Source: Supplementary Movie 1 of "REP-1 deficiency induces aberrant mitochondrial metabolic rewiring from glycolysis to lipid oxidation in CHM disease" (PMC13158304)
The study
The authors study choroideremia, an inherited retinal degeneration caused by mutations in CHM, the gene encoding Rab escort protein-1 (REP-1), which takes part in Rab prenylation and vesicle traffic. They use the human retinal pigment epithelium cell line ARPE-19, with or without REP-1 silencing, and medaka fish, and examine glucose transporters, metabolism and mitochondria.

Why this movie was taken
It is the wild-type (REP-1 not silenced) insulin condition; companion movies show REP-1-silenced cells given insulin or leptin. Live ARPE-19 cells were transfected with GFP-tagged GLUT4, a glucose transporter (green). The insulin dose is 1 µM in the methods. The imaging is by confocal microscopy. It is a single green-channel view. The related figure shows a time without insulin (T0) and then 30 s to 4.5 min of insulin, but whether the movie covers exactly this span is not stated. No clock or scale bar is visible in the first and last frames; frame interval and scale are not given.

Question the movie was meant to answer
Where is GLUT4-GFP in wild-type cells, and does its distribution or movement change over time with insulin?

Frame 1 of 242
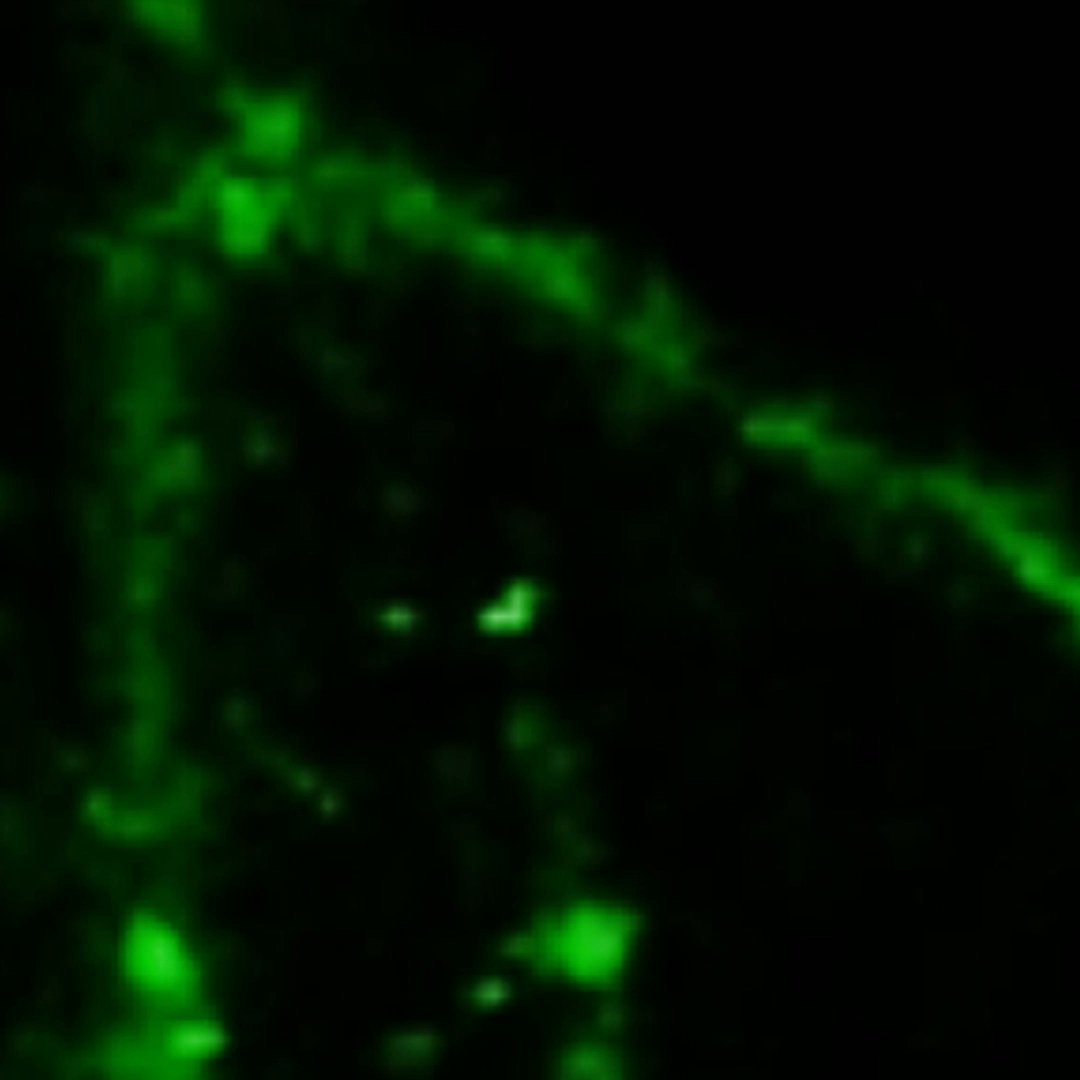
In this part of an ARPE-19 retinal pigment epithelial cell, GLUT4-GFP already sits in two pools: along what is probably the plasma membrane, and in compartments inside the cell. GLUT4 is a membrane-spanning glucose carrier, so its GFP tag reports where the transporter-bearing membranes are, not glucose uptake itself. In fat and muscle cells, most GLUT4 is held inside in storage vesicles until insulin, acting through PI3K and Akt, inhibits the Rab-GAP AS160/TBC1D4; Rabs such as Rab10 then promote vesicle docking and fusion at the surface, and endocytosis retrieves the carrier. REP-1 presents Rabs for prenylation, which lets them attach to membranes, so this REP-1-competent cell is the reference for the silenced ones.

Here the transporter lines two uneven, patchy borders that meet at a corner; one faces empty space, while the other, with faint signal beyond it, may be a contact with a neighbour. Inside, small puncta, a short beaded row and larger bright clusters are probably vesicles, a tubule or aligned vesicles, and endosomal or perinuclear stores, though overexpression can also cause accumulations. The border signal could reflect basal cycling, overexpression or insulin already acting, since this frame may not precede the hormone. Only later frames can show whether the carriers move or the border gains transporter.

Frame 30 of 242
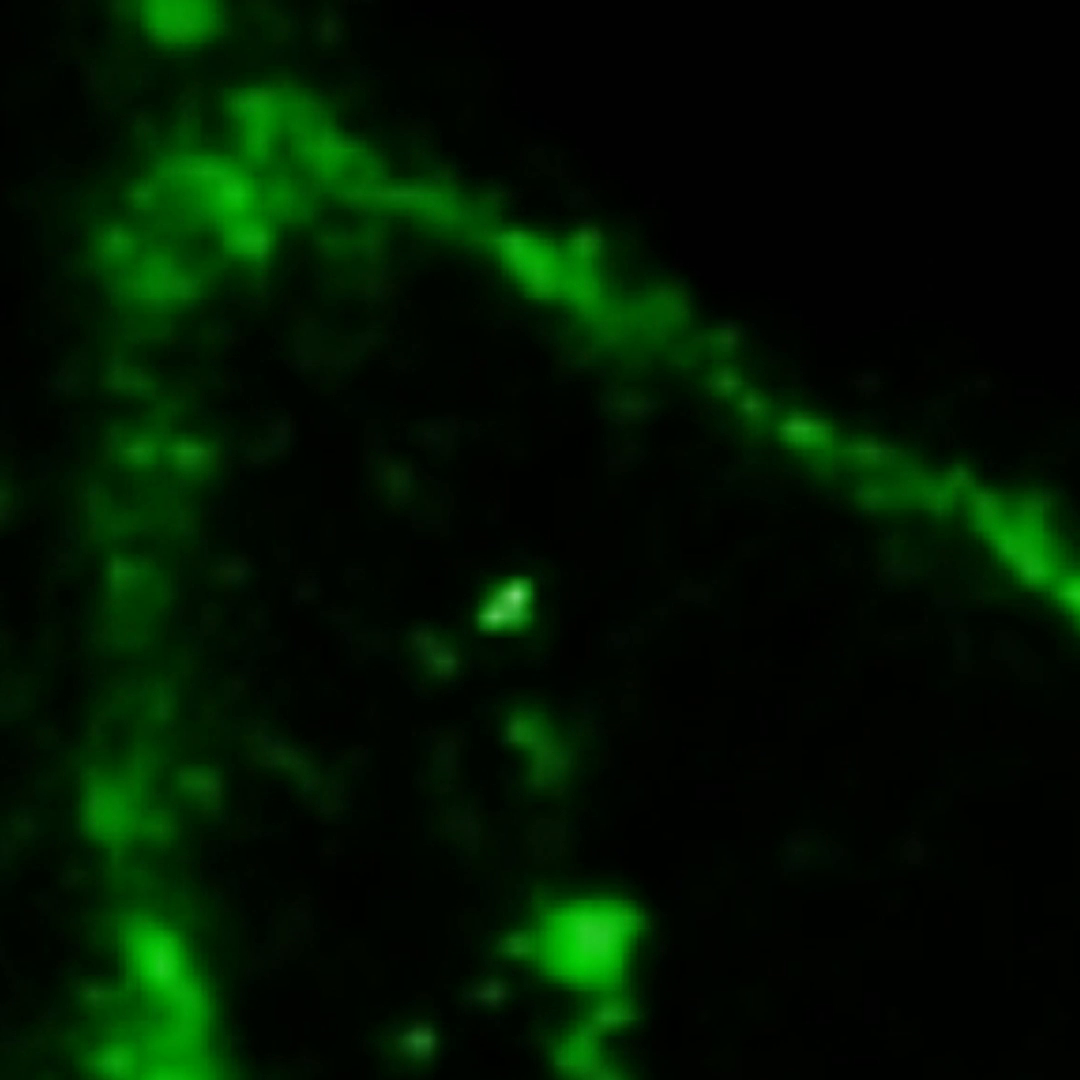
GLUT4-GFP keeps its two-pool arrangement, but the membranes carrying it are being remodelled locally, mostly at the border that may be a cell contact. There, the fairly smooth band breaks up into a wider, more punctate one, and transporter-bearing patches below the corner become more extensive. This could be vesicles gathering or fusing beneath the membrane, transporter clustering within it, endocytosis, or ruffling and tilting of the border; confocal imaging cannot separate these. The free edge stays lined throughout, with patches that shift and reshape.

Inside, the large cluster and the brightest punctum barely move, which suits tethered or slow endosomal stores, or overexpression aggregates. The smaller carriers are less constant: the punctum beside the bright one dims and reappears, a faint one later shows up slightly lower, and the beaded row weakens. They may be moving or leaving the focal plane. No carrier can be followed to the surface, and the stores do not clearly empty, so insulin-driven translocation is not yet shown.

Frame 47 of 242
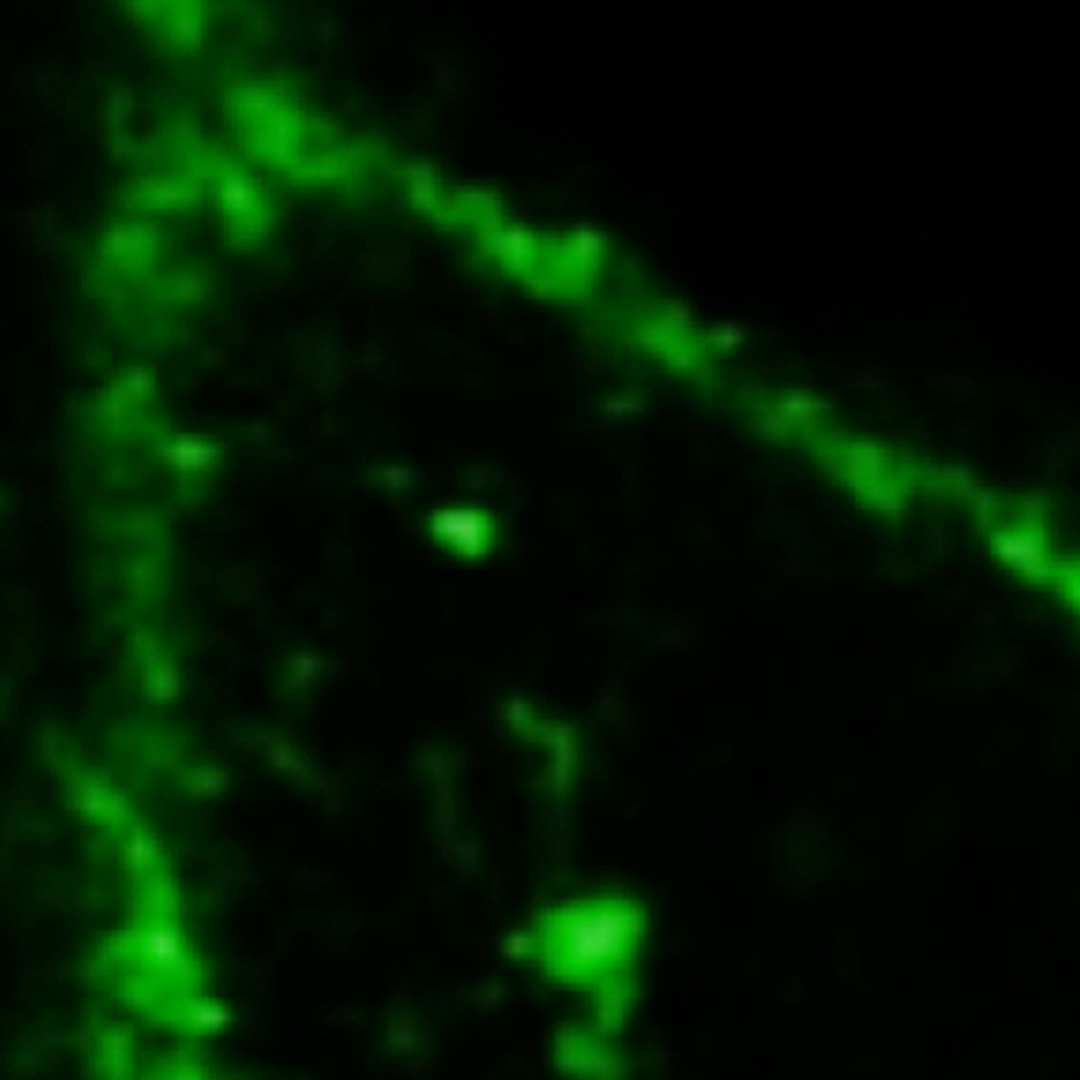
The brightest GLUT4-GFP punctum, probably an endosome or a vesicle cluster, now travels through the cytoplasm. It shifts in successive small steps toward the corner, while the large cluster deeper in the cell stays put, so this is not whole-cell drift. That corrects my earlier suggestion that this punctum was tethered. Motor-driven transport along microtubules is a likely cause, though slow cytoplasmic movement could also carry it. Its path leads toward a small stationary punctum that has been faintly present since the start and brightens briefly here. Each image is held for several frames, so apparent pauses are unreliable. No docking or fusion at either border is seen, and its smaller companion is lost early, by merging or by leaving focus.

Behind it, the short beaded carrier becomes a thin, bent strand, suggesting a tubular endosome, while late on the lower contact border resolves into a narrow slanting strand, perhaps a membrane fold. The free edge is now roughly a quarter to a third brighter than at the start, but the store and the signal beyond the contact border have brightened at least as much. Focus or detection could therefore explain the gain as well as insulin-driven delivery.

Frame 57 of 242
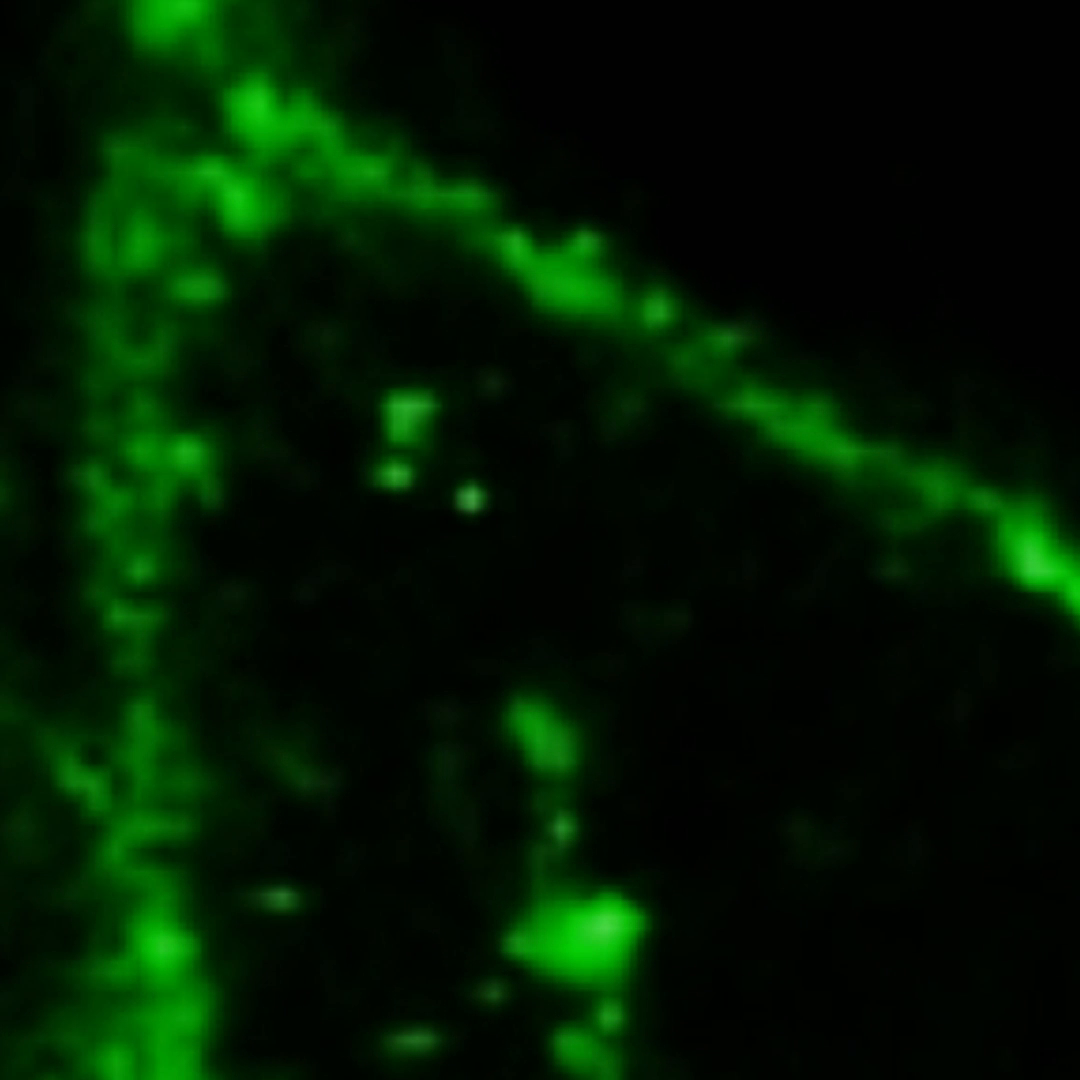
The moving GLUT4-GFP compartment reaches the stationary punctum that lay ahead of it. It stretches toward the corner with its brightest end trailing and its leading tip on that spot, rounds up over it, and then gives way to three smaller, mostly dimmer puncta. One of these occupies the stationary punctum's old position, and another lies where a faint spot already trailed behind the compact body, so the apparent division may partly be neighbours becoming visible again. A sorting endosome drawn out by motors and cut, or a cluster of vesicles coming apart, would also fit. In other cells, insulin triggers fusion of static GLUT4 vesicles with travelling endosomes (PMC9010770); a meeting like this could be such an event, but one label cannot show fusion. The puncta stay inside the cytoplasm, with no fusion at either border.

Behind them, the bent strand shortens into a thicker oblong body, perhaps a tubule retracting or tilting, while the large store next to it persists. The slanting strand at the contact border is not maintained, so it was a brief configuration. The free edge keeps its modest gain over the start, but the store and the signal beyond the contact border share it, so this is not yet a specific insulin response.

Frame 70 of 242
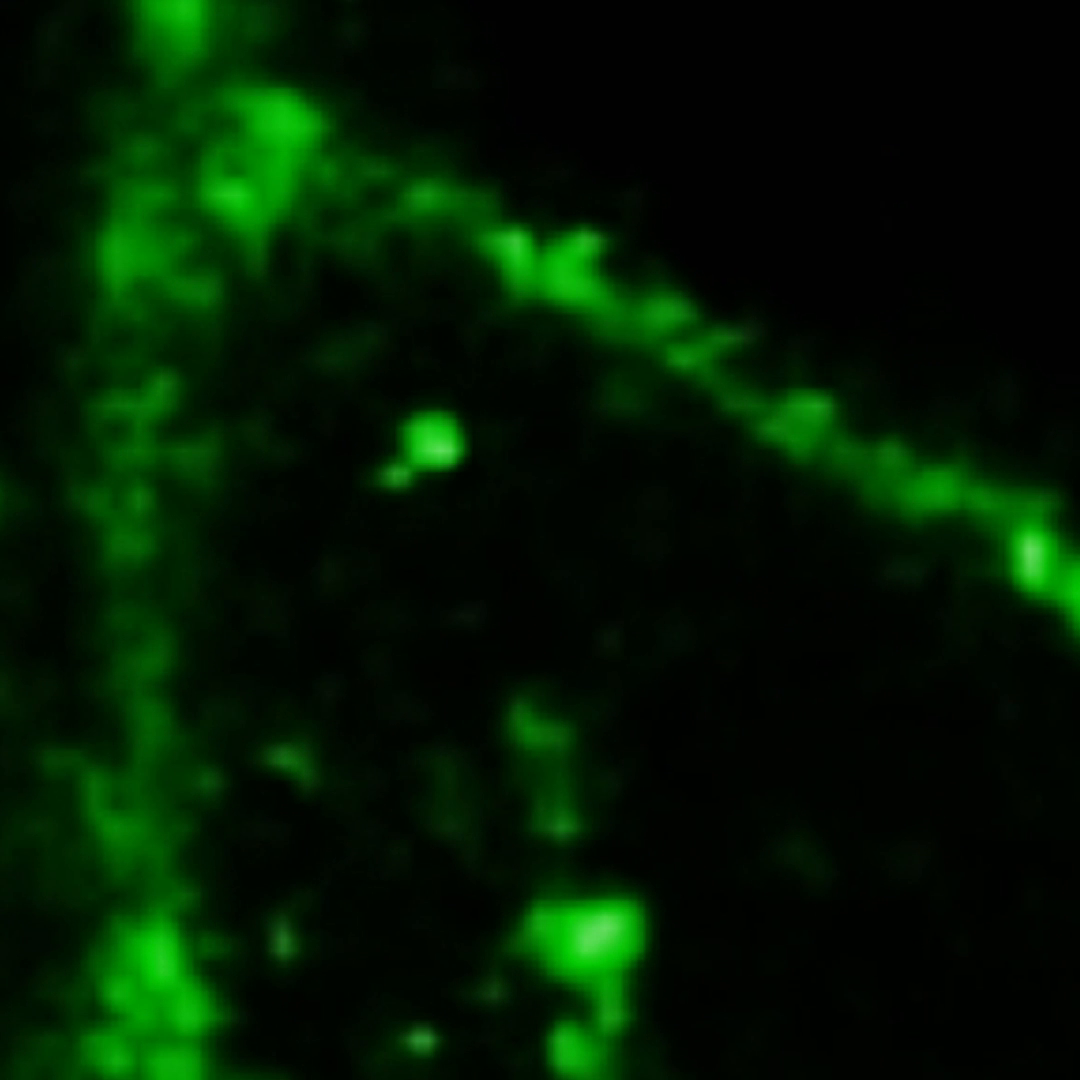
The GLUT4-GFP compartment that appeared to divide now gathers itself again around the stationary punctum. The lone trailing punctum vanishes first, then the foremost body settles back toward the stationary one, the group briefly forms a three-lobed body, and it ends as one bright, rounded compartment with a small attached knob. The knob lies exactly where the stationary punctum has been since before the compartment arrived, so it is probably that fixed vesicle with the traveller docked against it. Homotypic endosome fusion, which Rab5 and tethering proteins drive in other cells, could join them; so could clustering without fusing, or a lobed endosome rotating through the focal plane. My earlier division therefore now looks less like final fission. The compartment has stopped advancing toward the corner, and its brightening probably reflects packing or focus rather than new transporter.

Deeper in, the oblong body stretches toward the large store as a tapering strand, then dims, while the store persists. Transporter at the corner condenses into a bright patch as the contact border next to it becomes fainter and more diffuse, suggesting local membrane rearrangement or tilting. The free edge is now about half as bright again as at the start, but the store has gained as much and no internal carrier is seen joining either border, so insulin-driven delivery remains unshown.

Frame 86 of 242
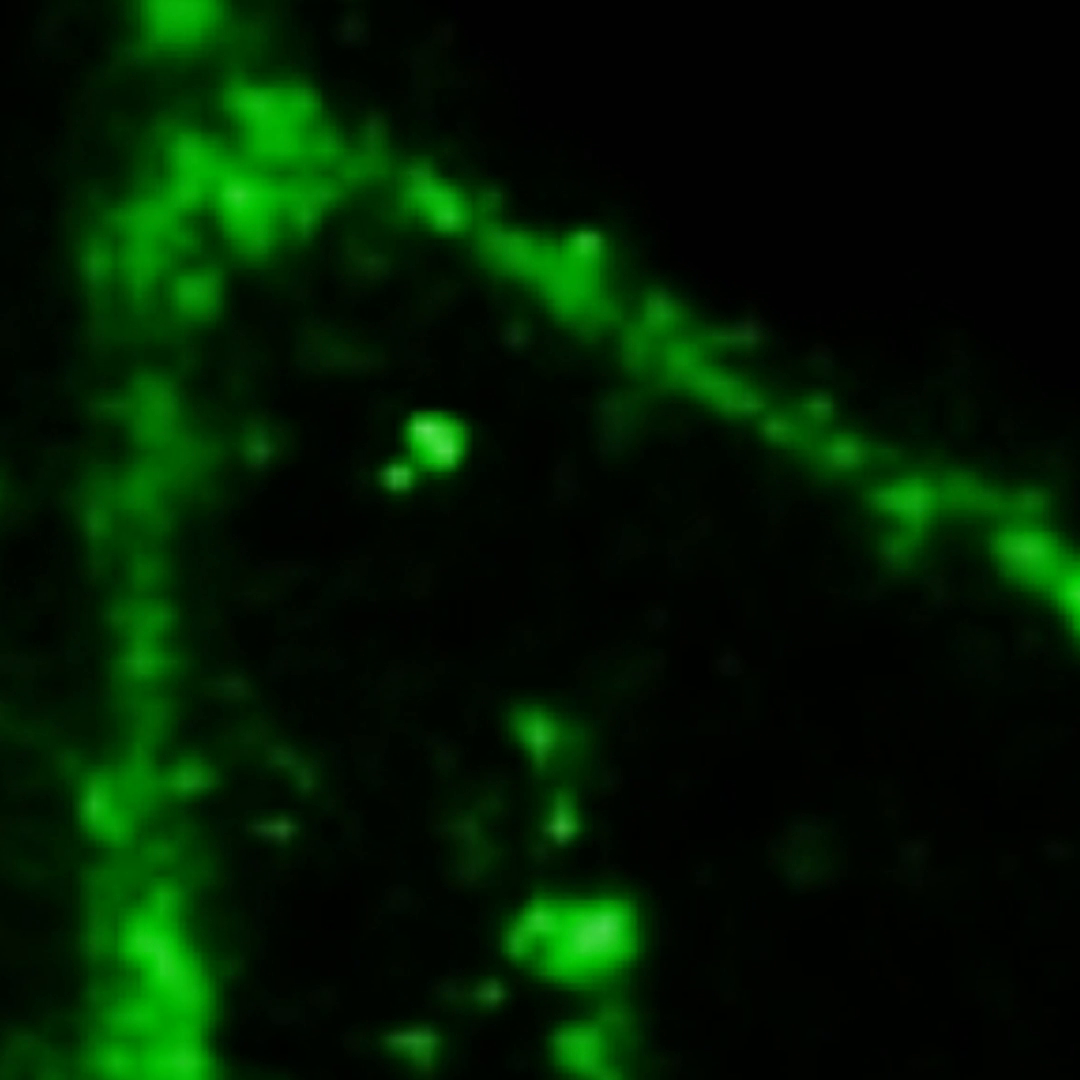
The GLUT4-GFP compartment has parked, yet its outline keeps changing. Its knob broadens into a stubby tail, lengthens, then narrows again to a small bead beside the rounded body, which hardly moves. The bead always returns to the point where the stationary punctum lay before the compartment arrived. This favours a travelling endosome docked against a fixed vesicle, with the link shifting in focus, over a tubule grown from the endosome itself, and over the completed fusion I considered earlier. Sorting endosomes elsewhere do form tubules to recycle cargo, but no carrier is seen leaving here.

Deeper in, the dimmed strand reappears as a bent thread with a terminal bead, then resolves into two spots, so its earlier dimming was not loss of the carrier. At the corner, the compact transporter patch spreads into a broader mesh joined more continuously to the free edge, probably by membrane folding or lateral redistribution, though local vesicle delivery or tilting could contribute. A small punctum appears against the lower contact border, but neither its approach nor fusion is seen. Both borders now carry about half as much signal again as at the start; the large store has brightened by a similar amount rather than emptying, so insulin-driven translocation remains unshown.

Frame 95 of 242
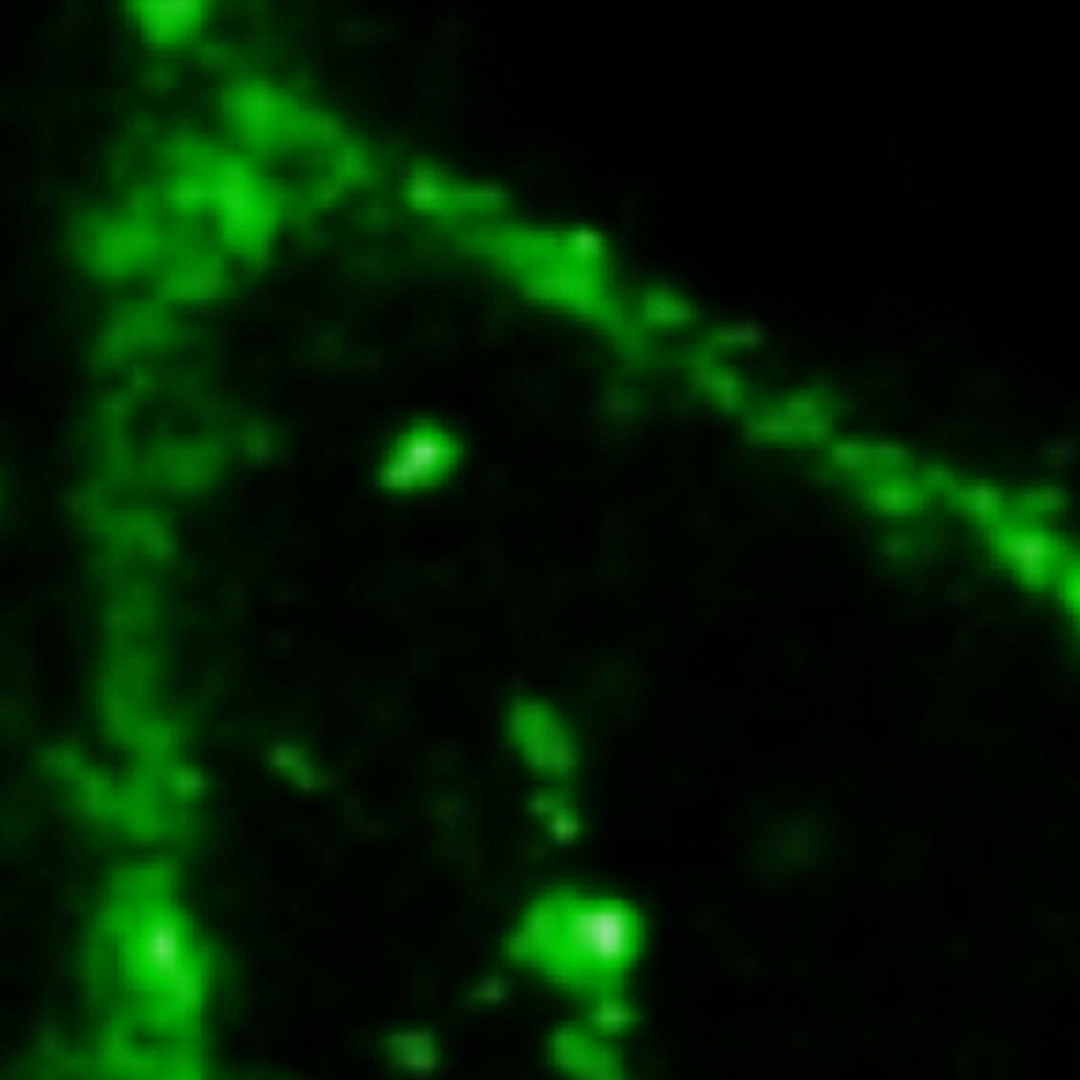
The GLUT4-GFP compartment near the corner closes up against the stationary bead. The bead first joins the rounded body through a short neck, then the two become one tapered body with no visible gap, as the body sits marginally back from the corner and the narrow end stays on the bead's site. Fusion of a docked endosome with a fixed vesicle would do this, as would a retracting tubule. Rotation or overlap below the resolution limit is also possible, and since earlier separations reversed, I would not call this fusion final. The form then holds, but the last images look nearly identical, so that stability may not be real.

Deeper in, the upper of the two spots lengthens into an oblong body reaching toward the beads beyond it, consistent with a tubule re-forming along the same path. Along the upper contact border, transporter spreads inward as a faint, loop-like mesh, perhaps a membrane fold or clustered vesicles. The free edge looks briefly smoother, then patchy again, while its slow overall gain since the start continues. The large store persists and has brightened nearly as much, so local remodelling continues without demonstrated delivery to the surface.

